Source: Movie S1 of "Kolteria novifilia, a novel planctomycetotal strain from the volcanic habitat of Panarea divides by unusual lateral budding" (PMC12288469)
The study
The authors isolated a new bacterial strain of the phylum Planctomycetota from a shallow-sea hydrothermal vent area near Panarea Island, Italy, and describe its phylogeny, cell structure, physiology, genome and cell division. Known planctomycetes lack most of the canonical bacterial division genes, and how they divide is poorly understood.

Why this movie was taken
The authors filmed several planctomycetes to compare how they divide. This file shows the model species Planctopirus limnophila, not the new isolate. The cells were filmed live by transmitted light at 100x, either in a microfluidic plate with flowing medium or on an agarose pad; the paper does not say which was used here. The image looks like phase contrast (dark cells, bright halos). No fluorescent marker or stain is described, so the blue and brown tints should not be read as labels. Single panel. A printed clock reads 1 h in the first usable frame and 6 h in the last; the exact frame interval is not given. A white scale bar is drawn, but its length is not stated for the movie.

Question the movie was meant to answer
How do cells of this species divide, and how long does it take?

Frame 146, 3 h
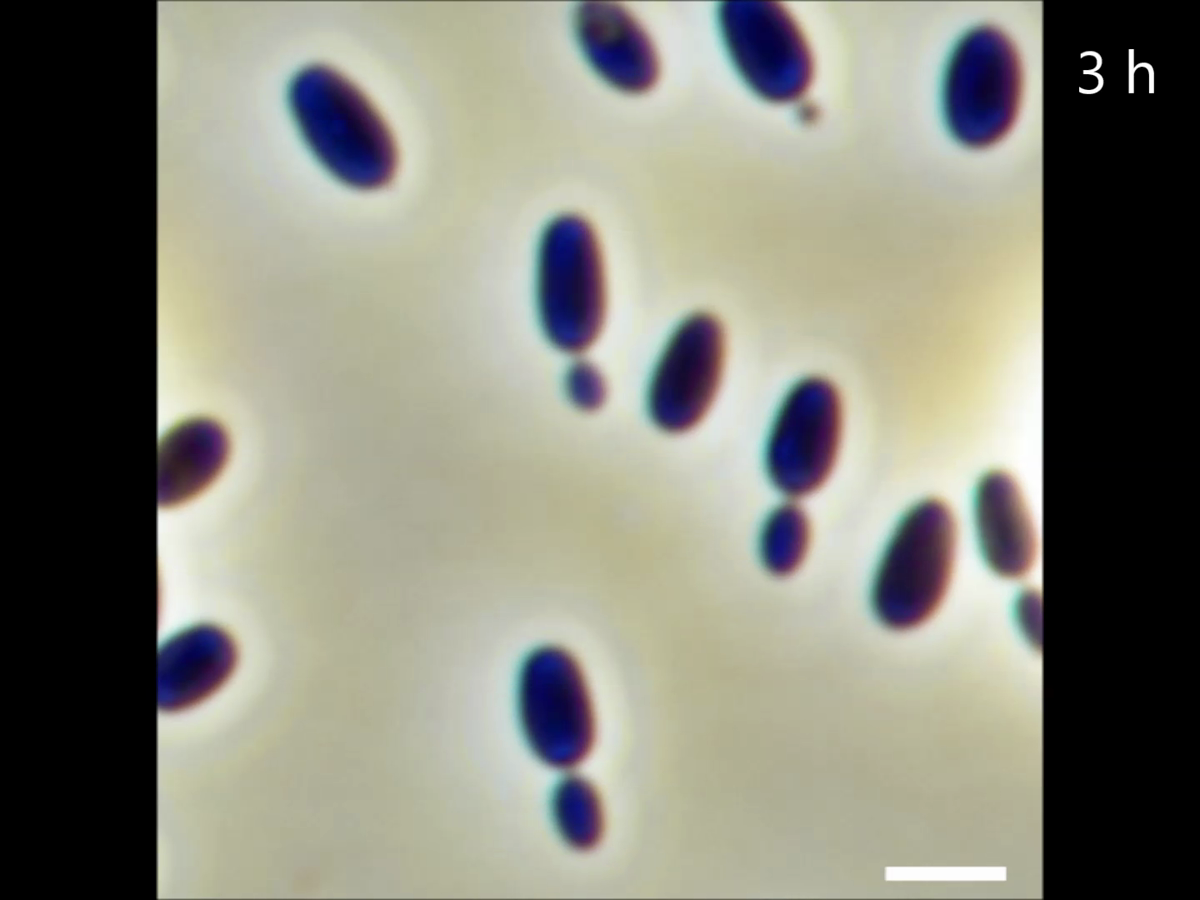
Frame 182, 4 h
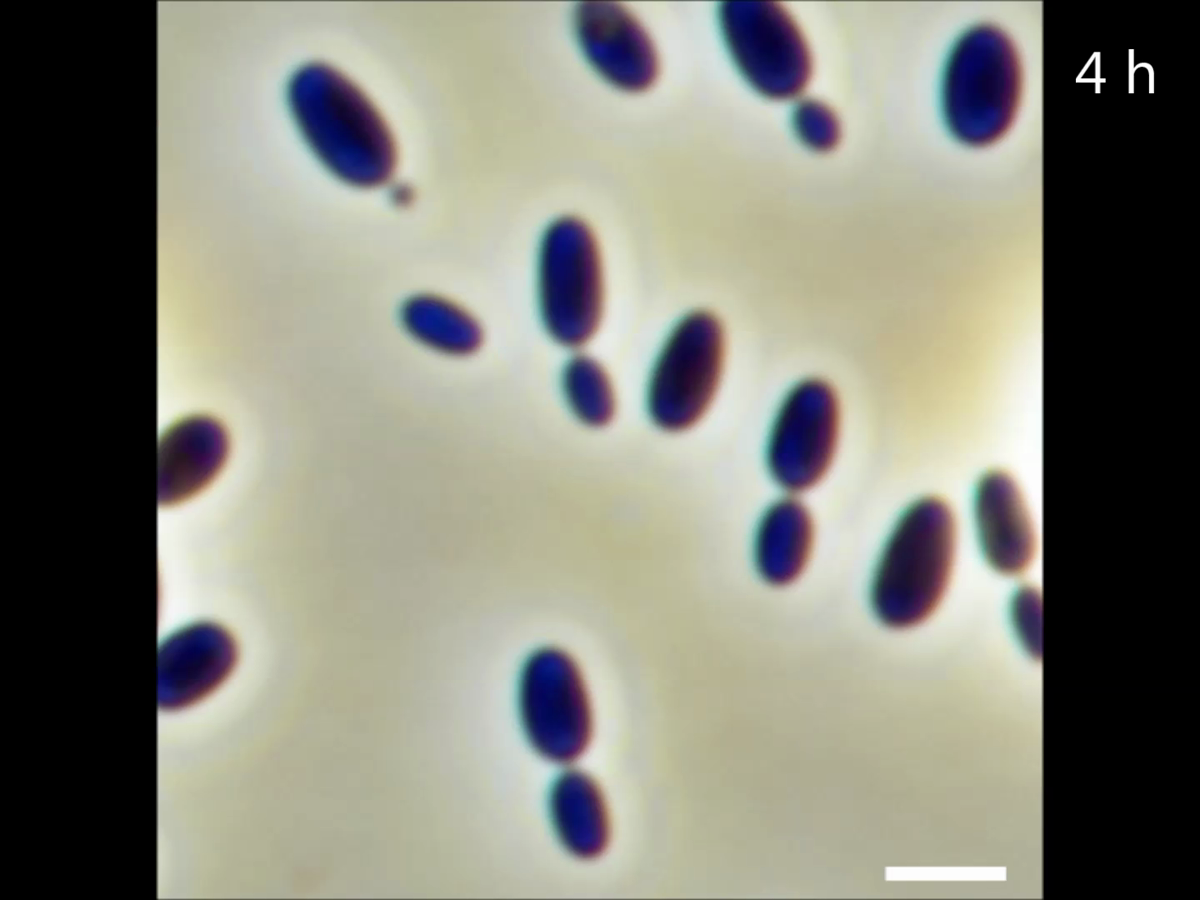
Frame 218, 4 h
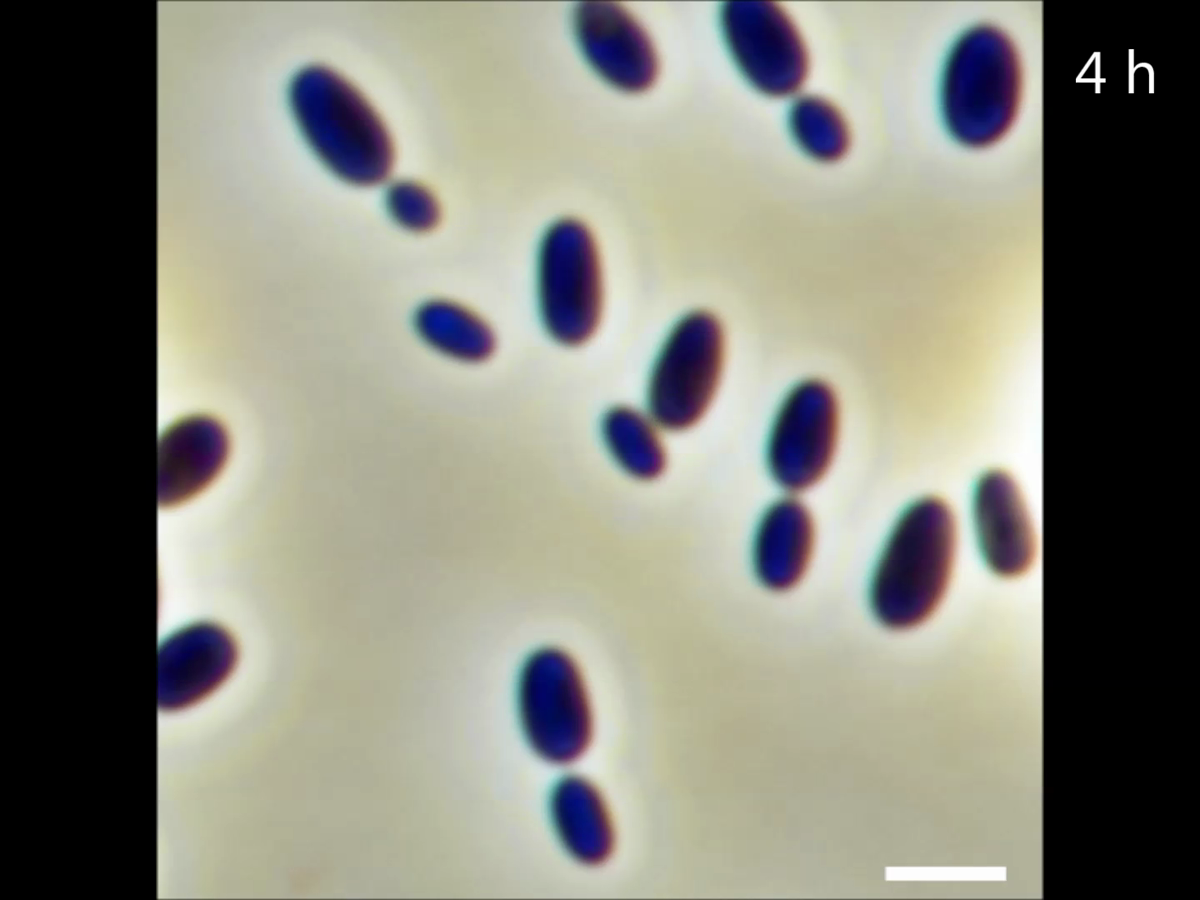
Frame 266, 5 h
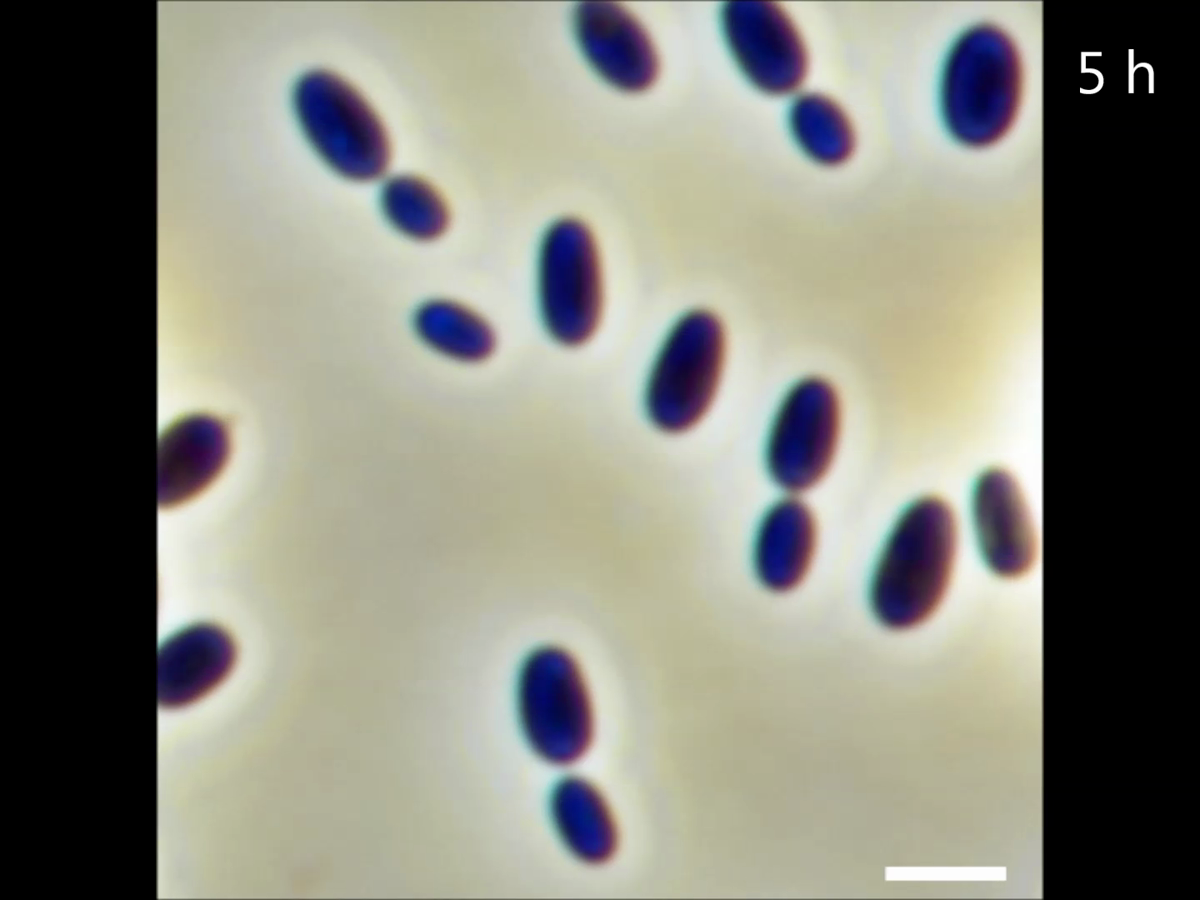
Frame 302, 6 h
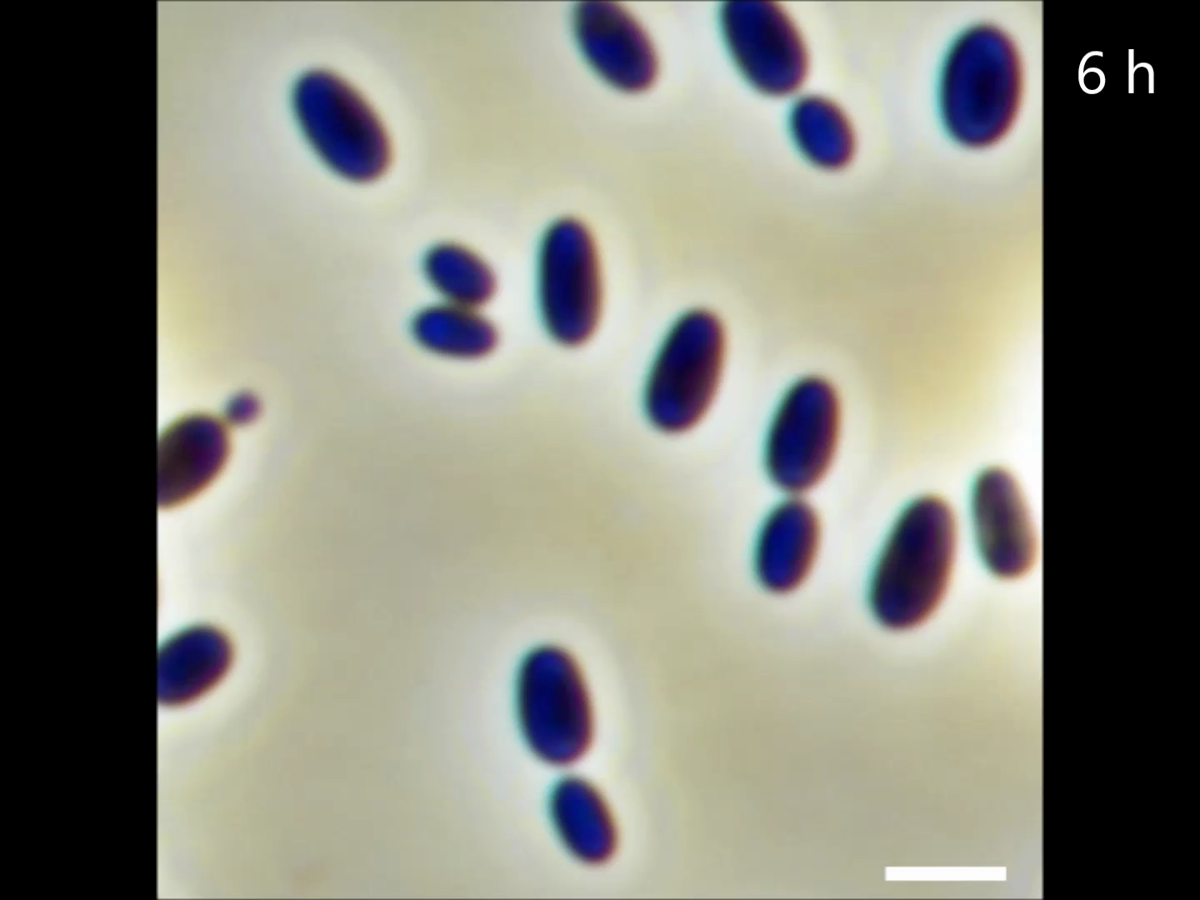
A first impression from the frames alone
Daughters stop growing whether attached or free, while retaining mothers regrow. Seen: daughters of the lone and third mothers fill quickly, then barely enlarge from about frame 210 to the end. The fifth mother's daughter reaches a similar plateau at a smaller size. The larger free cell keeps almost the same outline from frame 182 to 300, about two hours by the clock, while unbudded residents enlarge and the lone and third mothers regrow. Inference: the pause may belong to the daughter cell type and begin before separation, like a non-growing swarmer phase entered while still on the mother. Mother and daughter growing at different rates would also suggest two functionally separate cytoplasms, so the neck may close long before the pair parts. The notes treat the plateau mainly as the end of filling and do not compare it with the free cell.

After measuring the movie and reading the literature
Mothers regrow beside buds; most buds keep growing
In this budding bacterium three of four mothers that kept a filled bud beside them stopped shrinking and regrew, but only one of the three long-kept daughters almost stopped growing, so a general resting phase for daughters is not supported.

Planctopirus limnophila mothers make a bud at one pole. The first reader proposed that filled daughters stop growing, attached or free, while mothers that keep them regrow, and suggested a swarmer-like pause starting on the mother. What matters most for that cause (cytoplasmic exchange, neck closure, DNA state) cannot be tested in these unlabelled movies.

I measured every distinct image, about one per 6 min, at three thresholds. The daughter claim fails as a rule. Of three daughters kept for long after filling, one nearly stops: the lone daughter, 1.25 %/h in area against 5.25 for its mother. The third grows 4.8 against 6.1, and the top one 4.5 against 5.5 for a cropped mother. The free cell grows 3.1 %/h, inside the 2.3-6.0 range of three residents in the same window. It looked constant because such rates are hard to see in stills. The fifth daughter is flat for 0.3 h before release, too short to decide.

The mother claim mostly holds. Of four mothers with a filled bud beside them, lone and third regrow 14-18 % after shrinking by about a quarter, the cropped top one 7-8 %, and the fifth stays flat. The upright mother, which released early, does not regrow.

How tightly the two changes are linked is less certain. In the lone pair the breakpoints nearly coincide at the middle threshold (3.22, 3.24), and a neck gap opens by the next sampled image. In the other two pairs they can differ by 0.3-0.5 h, and the third pair never shows a gap. Separate compartments remain an inference. I also tested whether total volume stands still during filling. It does so in only two of four pairs, at one threshold, and simulated blur gives errors of the same order, so I drop that claim.

In Movie S3, Pan216 mothers also shrink, and both daughters keep enlarging afterwards. Gemmata could not be measured.

The source paper shows one filling pair (Fig 5A) and a still SEM (Fig S3), with duration and transfer in the text, but no size curves. Mother shrinkage in this species is published (PMC6952346); long retention in Gemmata is published (PMC2656463); slowing before separation is published in Caulobacter (PMC11474046). What is left is small: regrowth beside a filled bud in 3 of 4 mothers of one movie. Photobleaching across the neck as the mother begins to regrow would test the inference.

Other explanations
1. Arrest as a daughter-cell property begun while attached: about 10%. For: lone daughter, and the fifth daughter's brief flat spell. Against: 2 of 3 long-retained daughters and the free cell grow.
2. Lone daughter individually slow (short lag, damage, heterogeneity): about 50% for that cell. For: volume rate rises from 1.1 to 3.0 %/h between plateau halves (0.8 to 2.1 at the high threshold). Against: n=1.
3. Lone daughter's low apparent growth is optical (tilt, focus): about 25%. For: its centre brightens in green 16 to 24 and its axis turns. Against: third daughter brightens 14 to 18 and still enlarges.
4. Lone pair already separated after about 3.4, just lying together: about 50%. For: visible gap, steady 117-118 px distance. Against: the pair stays together for 2.5 h, and a fine link would not be resolved. The gapped top daughter still grows, so a gap does not predict arrest.
5. Mother regrowth is segmentation error: under 5% for lone and third, three thresholds agree; about 20% for the cropped top mother.

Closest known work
Nearest: PMC6952346 (opened, keyword passages), same species: cells gain volume, bud at largest size, and the mother then loses volume. Left over: regrowth beside a filled bud and the daughter rates; its supplementary size figure was not available to me, so it may contain these.
PMC2656463 (opened, passages), Gemmata: bud stays about 4 h at mother size before separating; daughter lag 3-5.5 h, mother lag 2-4 h; connecting passage until separation; cites ICPB 4232 swarmers needing up to 30 h to bud. Same: retention after filling. Differs: species, open passage.
PMC11474046 (opened, passages), Caulobacter: G1 growth slowdown begins before separation, after cytokinesis, stronger in swarmers. Nearly the proposed idea, other phylum.
PMC13450696 and PMC10632474, opened, passages: nothing on this. PMC6650430 (Hyphomonas): search abstract only.

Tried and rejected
Flat combined volume, rejected as evidence: change across filling is -5, 0, +4.5 % (lone) and -6, 0, +4.5 % (third) at low, middle, high threshold; fifth -14, -10.5, -7 %; upright -14, -10, -7 %. Simulated blurred cells with no true change read -0.8 to -7.0 %, and a true +7 % reads +1.9 to +7.5 %, so modest growth in the first two pairs cannot be excluded, and the fall in the others exceeds most of the simulated bias.
Watershed splits cut single cells, replaced by neck-only splitting. First Movie S3 tracking used wrong coordinates and matched nothing, redone. Right-edge mother regrows 21-23 % after release at two thresholds but its segmentation collapses at the lowest; lower-left mother +4-5 %, cropped, bud unseen: neither counted. Jumps at release (fifth mother, upright mother) coincide with loss of a touching neighbour and were not read as growth.

